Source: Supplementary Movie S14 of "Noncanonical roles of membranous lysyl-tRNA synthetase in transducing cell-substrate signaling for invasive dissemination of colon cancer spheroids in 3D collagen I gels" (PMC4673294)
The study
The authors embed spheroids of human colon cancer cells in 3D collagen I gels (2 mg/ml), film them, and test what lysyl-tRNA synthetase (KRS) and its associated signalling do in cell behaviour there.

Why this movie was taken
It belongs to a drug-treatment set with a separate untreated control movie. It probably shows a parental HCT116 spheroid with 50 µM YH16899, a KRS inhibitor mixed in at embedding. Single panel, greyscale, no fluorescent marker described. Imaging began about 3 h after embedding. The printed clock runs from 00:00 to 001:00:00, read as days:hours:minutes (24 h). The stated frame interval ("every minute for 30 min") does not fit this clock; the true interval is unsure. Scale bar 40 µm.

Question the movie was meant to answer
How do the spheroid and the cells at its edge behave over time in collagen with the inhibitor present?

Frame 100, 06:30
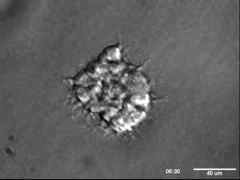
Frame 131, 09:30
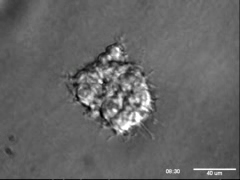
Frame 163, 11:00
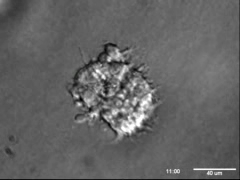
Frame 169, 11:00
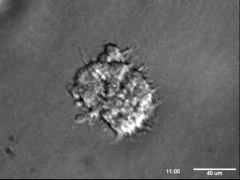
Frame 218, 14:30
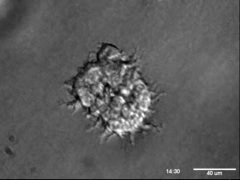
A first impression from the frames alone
One rim site repeatedly rebuilds a long process along nearly the same path and twice ends as the same stalked bulb, about 12 h apart. Seen: long processes leave this patch at about 03:59, 09:00-10:30, 17:30-18:00, 19:00-23:00 and 26:30-28:30. Most tips end within roughly 10-15 µm of one another. Twice the process collapses into a bulb or club of similar size in nearly the same place: at 11:00 (after about 33 µm reach) and from 23:30 to 25:00. The first bulb is gone by the next half-hour step, but the second lasts about 1.5 h. The notes treat these as separate episodes or as one site holding from 18:30. The recurrence spans most of the movie, including the period before 18:30. Inference: either one cell stays protrusive, or earlier extensions left a durable track or grip point in the collagen (aligned fibres, a proteolysed microtrack, deposited matrix) that later ones re-use. Matrix memory would mean that probing which looks futile still conditions the gel.

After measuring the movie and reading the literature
Tumour clump re-extends an arm from one spot
In one drug-treated tumour-cell clump, one spot on the edge put out long arms in two bouts about eight hours apart, and after each bout the arm shortened into a similar blob in about the same place; why is untested.

What is missing comes first. The cause needs labelled cells, faster imaging and a view of the collagen, none of which this movie has. No chance test was run for the two clubs, and the supplement's figure pages were not opened before calls ran out.

The movie is the spheroid of Fig. 4A's HCT116 + YH16899 row, with 65 real images 30 min apart by its clock and negligible sampled drift.

Seen. At the cleft between left flank and lower pole a process grows from 9.0 h, reaches about 33 µm by 10-10.5 h and at 11.0 h is a club 16 by 12 µm. A process holds the spot until 12.5 h, then a knob; 14-16.5 h is nearly quiet. Processes return at 17.5 h, reach about 31-32 µm at 21-21.5 h, shorten at 22 h, put out one more tip at 23 h and round into a club until 25 h. The clubs at 11.0 and 24.5 h lie about 1.4 µm apart, though the measuring region favours agreement. So 2 bouts and 2 clubs at 1 site of 1 spheroid are supported. Of the five bouts listed, the 4 h one is uncertain and the 26.5-28.5 h one starts about 14 µm away.

Measured against it. Episode counts around the rim are at chance for 8-12 µm cut-offs and borderline at 15 µm. Far re-use is above chance in three of four time divisions (p 0.003-0.04) but not the fourth (0.34), uncorrected and for a site chosen after viewing. The path shifts sideways at 21-22 h. The club template missed 24.5 h and matched unrelated texture almost as well.

Elsewhere. The two-club sequence was seen in 0 of 5 other movies, not systematically searched. In the one measured, with U0126, two sites stay protrusive for most of the movie, without far re-use.

Untested. One cell fixed at the cleft fits the stable base and graded shapes, but is inferred. A collagen track has no direct support: no ridge remains in the quiet interval, but that measure also misses some visible processes, so it argues only weakly against. A pre-existing fibre bundle would look identical.

Print. The paper's passages and Fig. 4 panels score dissemination only. The nearest opened paper, PMC10605924, already describes extending and retracting spheroid processes. What is left is one example of two bouts from one base: modest, and of a known kind.

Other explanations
1. Matrix memory, a track left in the collagen and re-used (about 12%). Needs collagen reflection imaging and an MMP inhibitor; neither available. For: corridor partly re-used, marginal statistics. Against: no residual ridge on the path at 14-16.5 h (1.63; gel-position SD 2.2); sideways shift at 21-22 h; 26.5-28.5 h processes use another base. Limit of that negative: the line measure detects well-aligned processes (23-27 at 10, 10.5, 20.5 h) but scored only 2.4, 7.7 and 3.6 at 9.0, 9.5 and 19.5 h when a process is visible, and 13.8 at 3.5 h, before either bout. DIC would not show fibrils. So it is weak evidence against.

2. Fixed gel or rim geometry, an existing fibre bundle or gap at the cleft (about 20%). Needs the same imaging. For: fixed cleft; contact guidance is established. Against: nothing direct; inseparable from rival 1 here.

3. Chance clustering of many probing processes, picked after viewing (about 18%). For: episode counts at chance for 8-12 µm cut-offs, long-episode counts p 0.29 and 0.60, three-block re-use p 0.34. Against: far re-use p 0.003-0.04 in three of four splits and two near-coincident clubs.

Artefacts: sampled drift negligible; repeated frames are display holds, so '57-452' is about 52 time points; the last images (about 30-32 h) change less than usual and were left out of the a check and 24 statistics. DIC shading may favour this rim direction; not corrected.

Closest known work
Nearest opened: PMC10605924 (passages). Spheroids send 30-100 µm processes into collagen that extend and retract at about 21-25 µm/h, are followed by new extensions, and pull collagen. Same: length, extension and retraction. Left over here: two bouts from one base with two matching clubs, in one spheroid; and no basement-membrane coat.

PMC4589685 (opened): single cells keep protrusion direction over 12 h in aligned 1 mg/ml collagen but are more isotropic at 2-2.5 mg/ml; MT1-MMP overexpression did not change protrusion orientation at 1 mg/ml. This movie's nominal gel is 2 mg/ml, where that result argues against strong guidance.

PMC11053316 (opened in passages): colorectal spheroids in collagen, actin nucleators; calls HCT116 non-invasive without TGF-beta. No site recurrence in passages read.

PMC8956187 (abstract opening only): single cells generate self-reinforcing contact guidance by local fibre remodelling, so the general matrix-feedback idea is in print. PMC5662575 (abstract opening only): individual protrusions follow local fibres.

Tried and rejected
Episode clustering by angle: not above chance at 8-12 µm, borderline at 15 µm. Residual-track profile: a weak dip at first, possibly from nearby knobs, not above background in a distal repeat, whose sensitivity to displaced processes is poor. Template matching of the club: missed 24.5 h and matched unrelated texture nearly as well. Automatic tip tracing mixes in neighbours. Cleft detector jumps in 4 of 18 hourly images. First scale reading of 68 px included clock digits and was corrected. Not run, calls exhausted: a chance test for the club positions, systematic search of the other movies, the supplement's figure pages.

